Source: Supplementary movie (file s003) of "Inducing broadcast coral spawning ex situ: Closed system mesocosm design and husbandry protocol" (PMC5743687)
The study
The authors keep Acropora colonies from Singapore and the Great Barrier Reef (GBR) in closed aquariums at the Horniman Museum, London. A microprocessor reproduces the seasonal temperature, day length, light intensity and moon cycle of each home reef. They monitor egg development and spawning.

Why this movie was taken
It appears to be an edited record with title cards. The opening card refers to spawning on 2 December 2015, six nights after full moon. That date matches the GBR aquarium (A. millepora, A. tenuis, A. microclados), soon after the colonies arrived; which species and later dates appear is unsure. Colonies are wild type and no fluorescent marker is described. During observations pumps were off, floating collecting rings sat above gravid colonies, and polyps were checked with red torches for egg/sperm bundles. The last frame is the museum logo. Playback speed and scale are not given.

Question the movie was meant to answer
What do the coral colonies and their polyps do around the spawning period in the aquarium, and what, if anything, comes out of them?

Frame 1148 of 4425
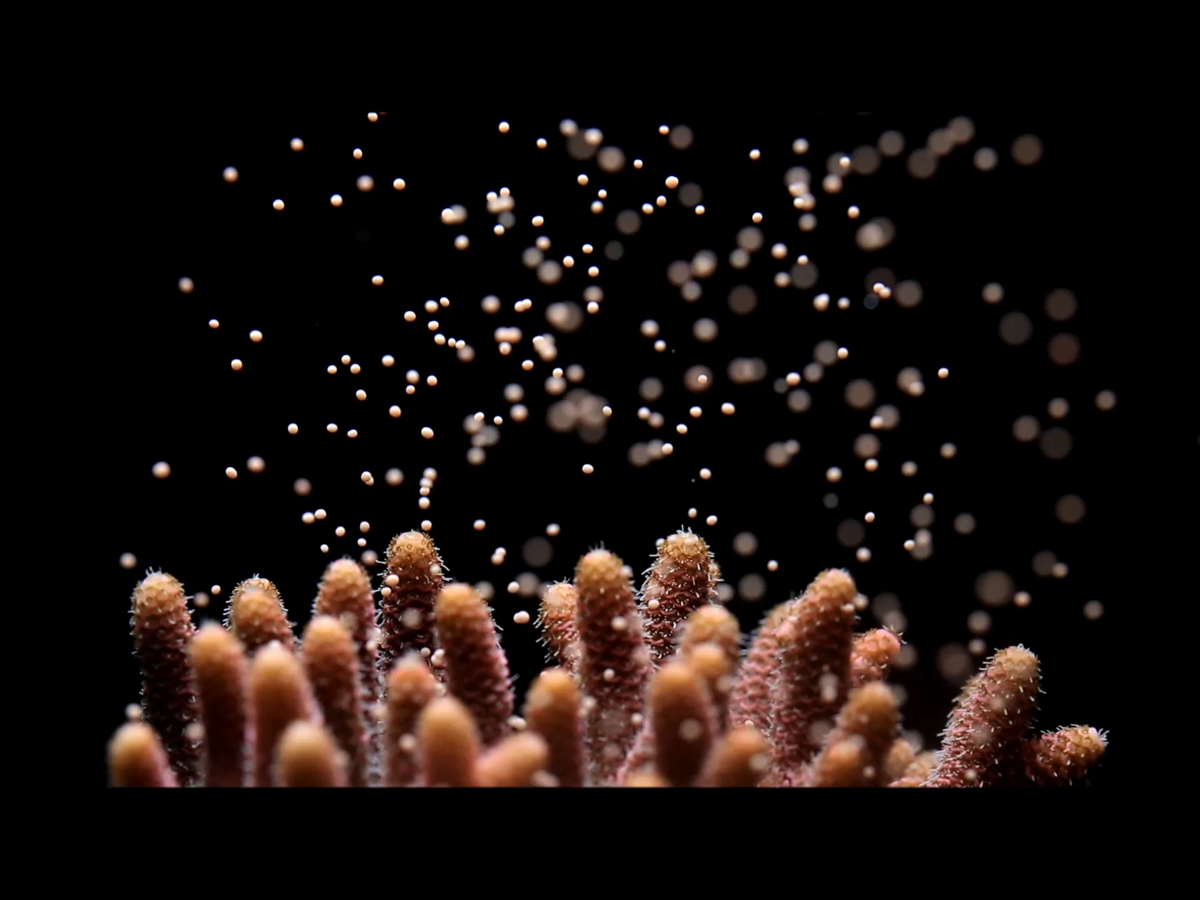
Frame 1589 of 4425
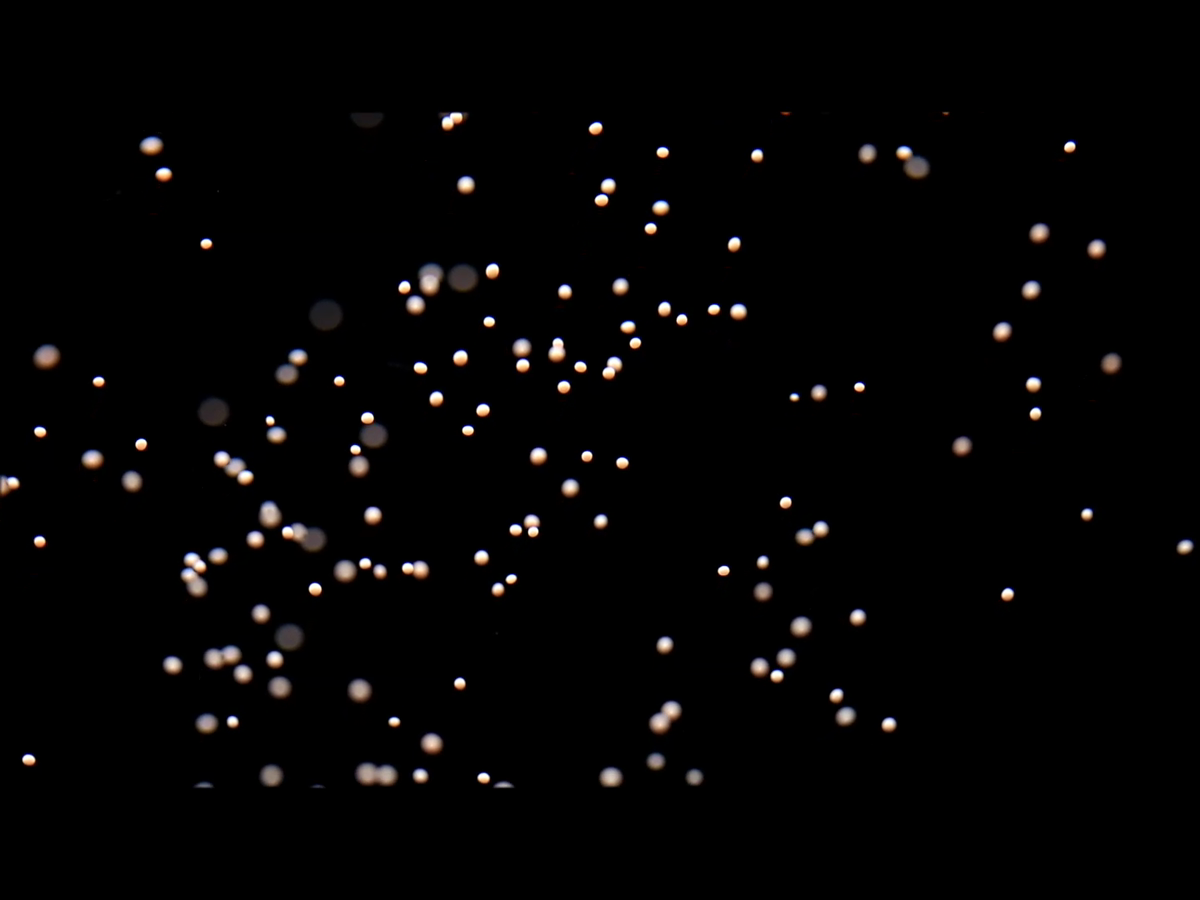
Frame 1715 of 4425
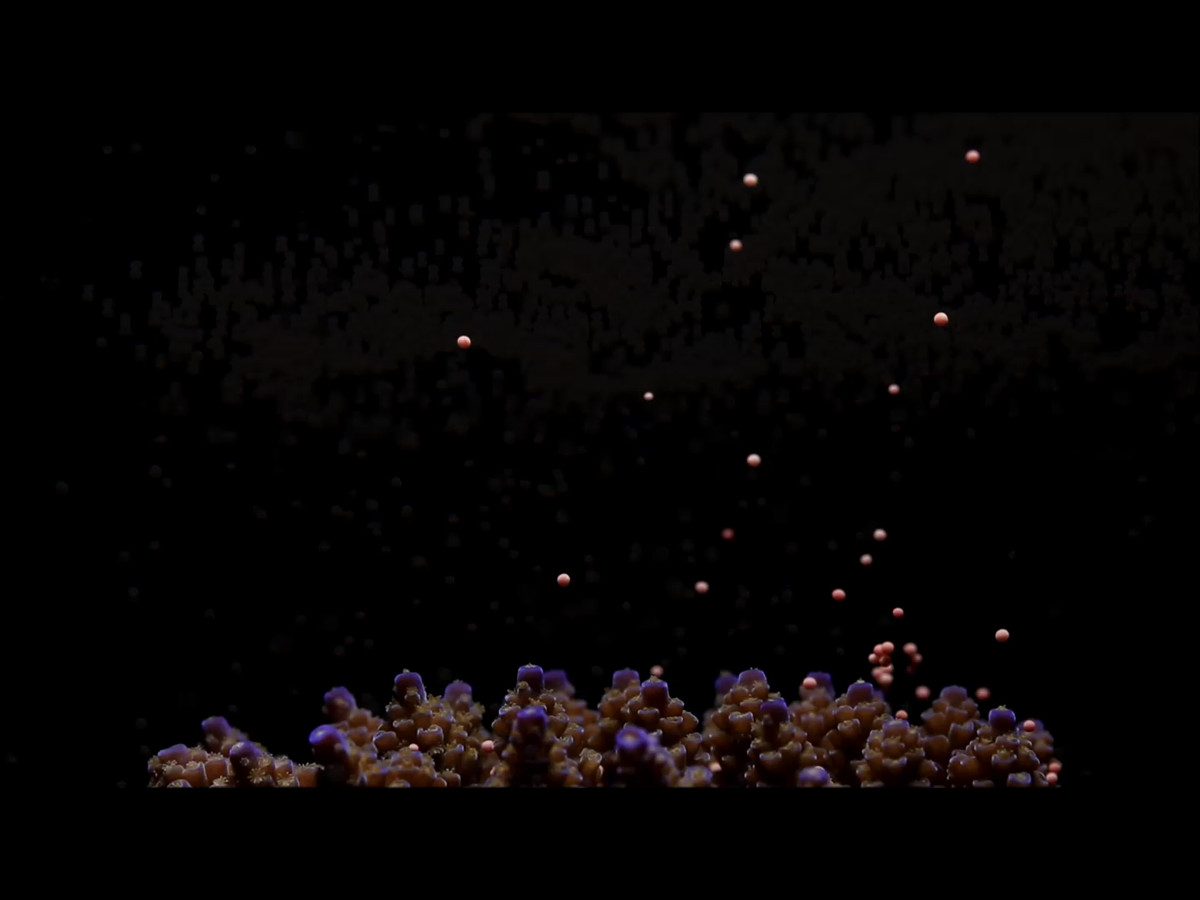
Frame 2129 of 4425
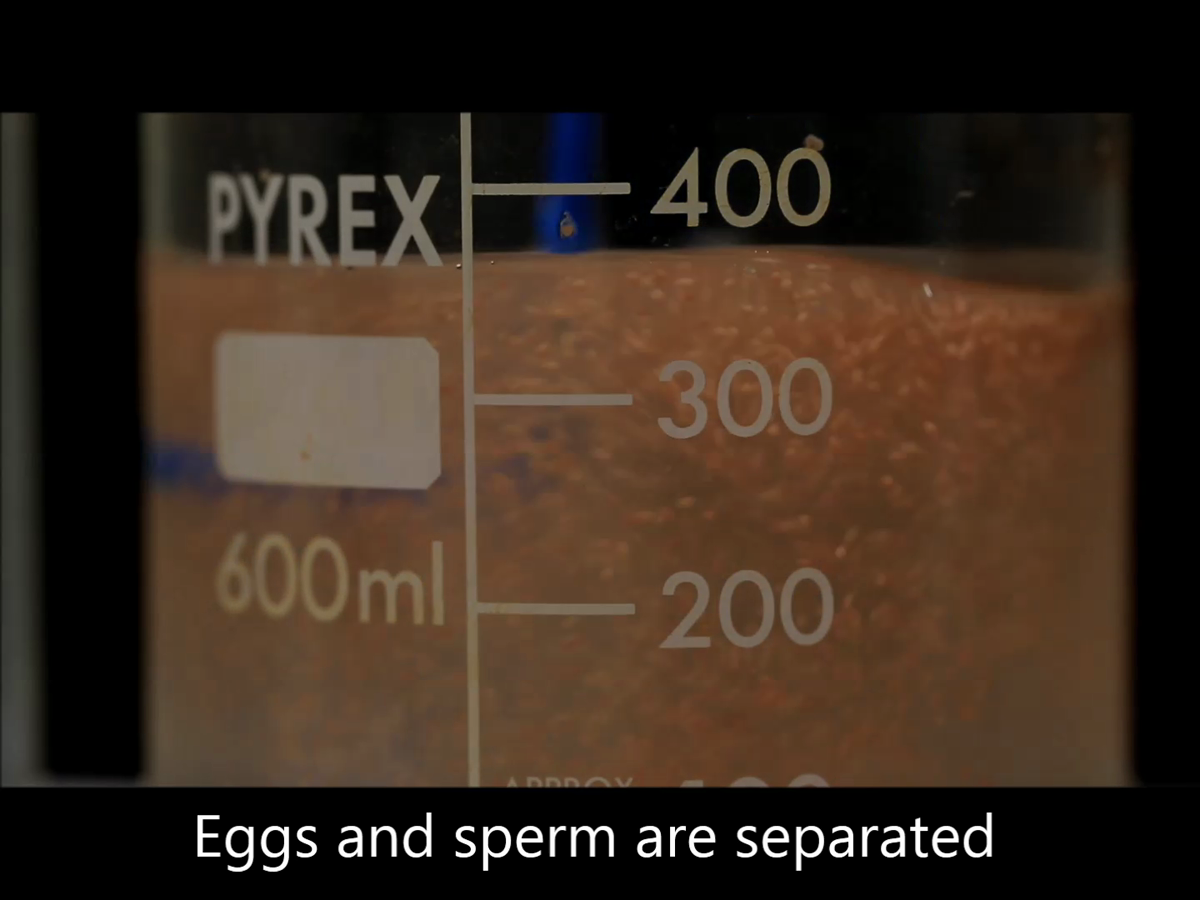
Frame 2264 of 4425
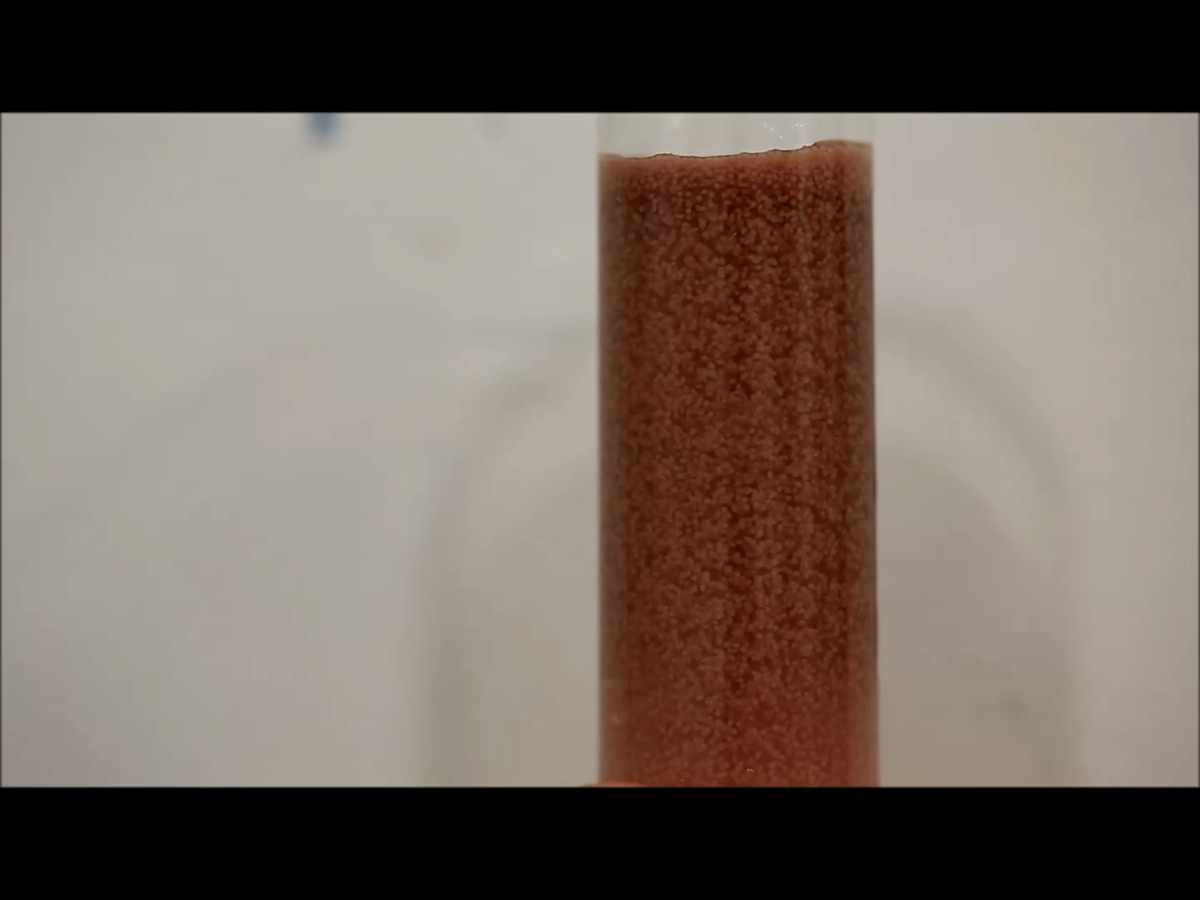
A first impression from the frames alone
Clusters hang almost still while single bundles climb past. A compact group sits above a few branches in frame 1714, and a lumpy multi-bundle body is visible in 1829. The notes record these hanging nearly fixed as singles pass. Buoyant bundles should not hover, so a tether or ballast is needed; mucus is the likely agent but no thread is resolved. Retention would spread arrival at the surface over time and could also keep gametes of one colony together.

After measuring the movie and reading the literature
Coral egg bundles hover, and one breaks away
In three shots of a purple-tipped coral, 32 tracked objects (egg-and-sperm packets or clumps of them) hang almost still above the branches while others rise, and one packet is followed from near rest to normal rising speed, as if held by a stretching thread that cannot be seen.

What could not be tested comes first: no strand was cut, stained or seen, and no bundle's density was measured. The dark background is clipped to zero, so a failed search for threads says nothing.

Egg-sperm bundles of broadcast-spawning Acropora are buoyant, and the source paper says they floated directly up into collecting rings. In one purple-tipped coral here many do not. Frames 1714-1985 are four shots joined by cuts. Across the first three, 32 of 55 tracked objects move at under 1 px/frame. In the first, two clumps barely move while 17 singles rise at a median 2.67; one single crosses a clump's image position without slowing, though depth is unresolved. The lumpy body at 1829 is a defocused clump. The third shot, missed by the first reader, is the clearest for hanging: 24 of 26 objects stand nearly still, as singles, pairs, a string and a clump. In the fourth shot bundles move freely. Five shots of other colonies gave no slow tracks (0 of 369, and 0 of 16).

One bundle shows a release. Well above any visible branch, it goes from near rest to about free-rise speed in steps of 2.6, 4.1, 6.5, 7.8, 12.3 and 18.2 px, at constant apparent size. Two others speed up partly. That is 3 of 54 tracks, against 0 of 227 in other colonies, 159 of them from a single shot. Neighbours move steadily at the same time, so a playback ramp is excluded. A stretching strand explains hanging and release together, and a sticky mucous sheath is known.

Several measurements do not help. Most hanging bundles keep or lose creep speed (median end/start ratio 0.55 in the third shot, on sub-pixel steps). Creep does not rise with height, and sideways drift of clumps overlaps that of risers. The one visible tail, in another colony, was on a bundle that was rising. Playback speed is unknown. The three shots are probably one colony.

So the observation is confirmed, a tether is likely, mucus is inference, and the proposed benefits are untested. The paper's text, its only spawning figure and both supplements do not mention it; Figures 1-5 were judged by caption only. Ten searches and eight papers opened gave one relative, the sediment-ballasting study PMC4761919, where bundles are weighed down, not held. Spawning observers may know this already. Next: backlit macro filming with stain, cutting below a hanging string, and several colonies in still and moving water.

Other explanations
Neutral or ballasted bundles (about 12%): for, constant hovering in most tracks and the overlapping sideways drift; against, C's change to free speed and fixed strings for a whole shot. No sediment is seen; density not measured.
Local downward current or still eddy (about 4%): H passes the clump at normal speed, but depth is not resolved; pumps were off in the paper's Methods.
Other tether, e.g. tentacles, mesenterial filaments or tissue (about 10%): possible near polyps, less likely for bundles many diameters above the tips.
Artefact, i.e. freeze, splice or speed ramp (about 1%): other bundles in the same frames move steadily. Motion in depth (about 2%): area of C constant.
Slow-motion playback: unknown; strong slow motion would weaken the argument that C should reach full speed almost at once, but not the hovering.
Still aquarium water and stress mucus after transport: a possible contributor, untested.

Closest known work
Nearest opened: PMC4761919 (passages). Same: a sticky mucous sheath affects bundle ascent. Differs: bundles are weighed down by sediment, not held above the colony. Left as new: hanging strings and clumps in clean water, and one smooth release.
Opened by word search with no match: PMC8943061, PMC3770960, PMC4950549, PMC9293913, PMC13007638, PMC3515527. PMC10196216 mentions mucus only as entangling larvae.
Not opened: PMC13585127, PMC9611572 (filament physics, listed).
Ten searches of open-access titles and abstracts do not reach older spawning descriptions or husbandry guides; spawning observers may know this well.

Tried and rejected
Thread search by averaging and contrast stretch: nothing but compression streaks; clipped background, and no positive control in these shots. Creep speed against height: no significant relation. Sideways drift as a test of free versus held: ranges overlap. General acceleration of hanging bundles: not found, median end/start ratio 0.55 in shot 1857. First tracker picked up corallites and was replaced. Between-shot speed comparison dropped, as magnification and playback are unknown.

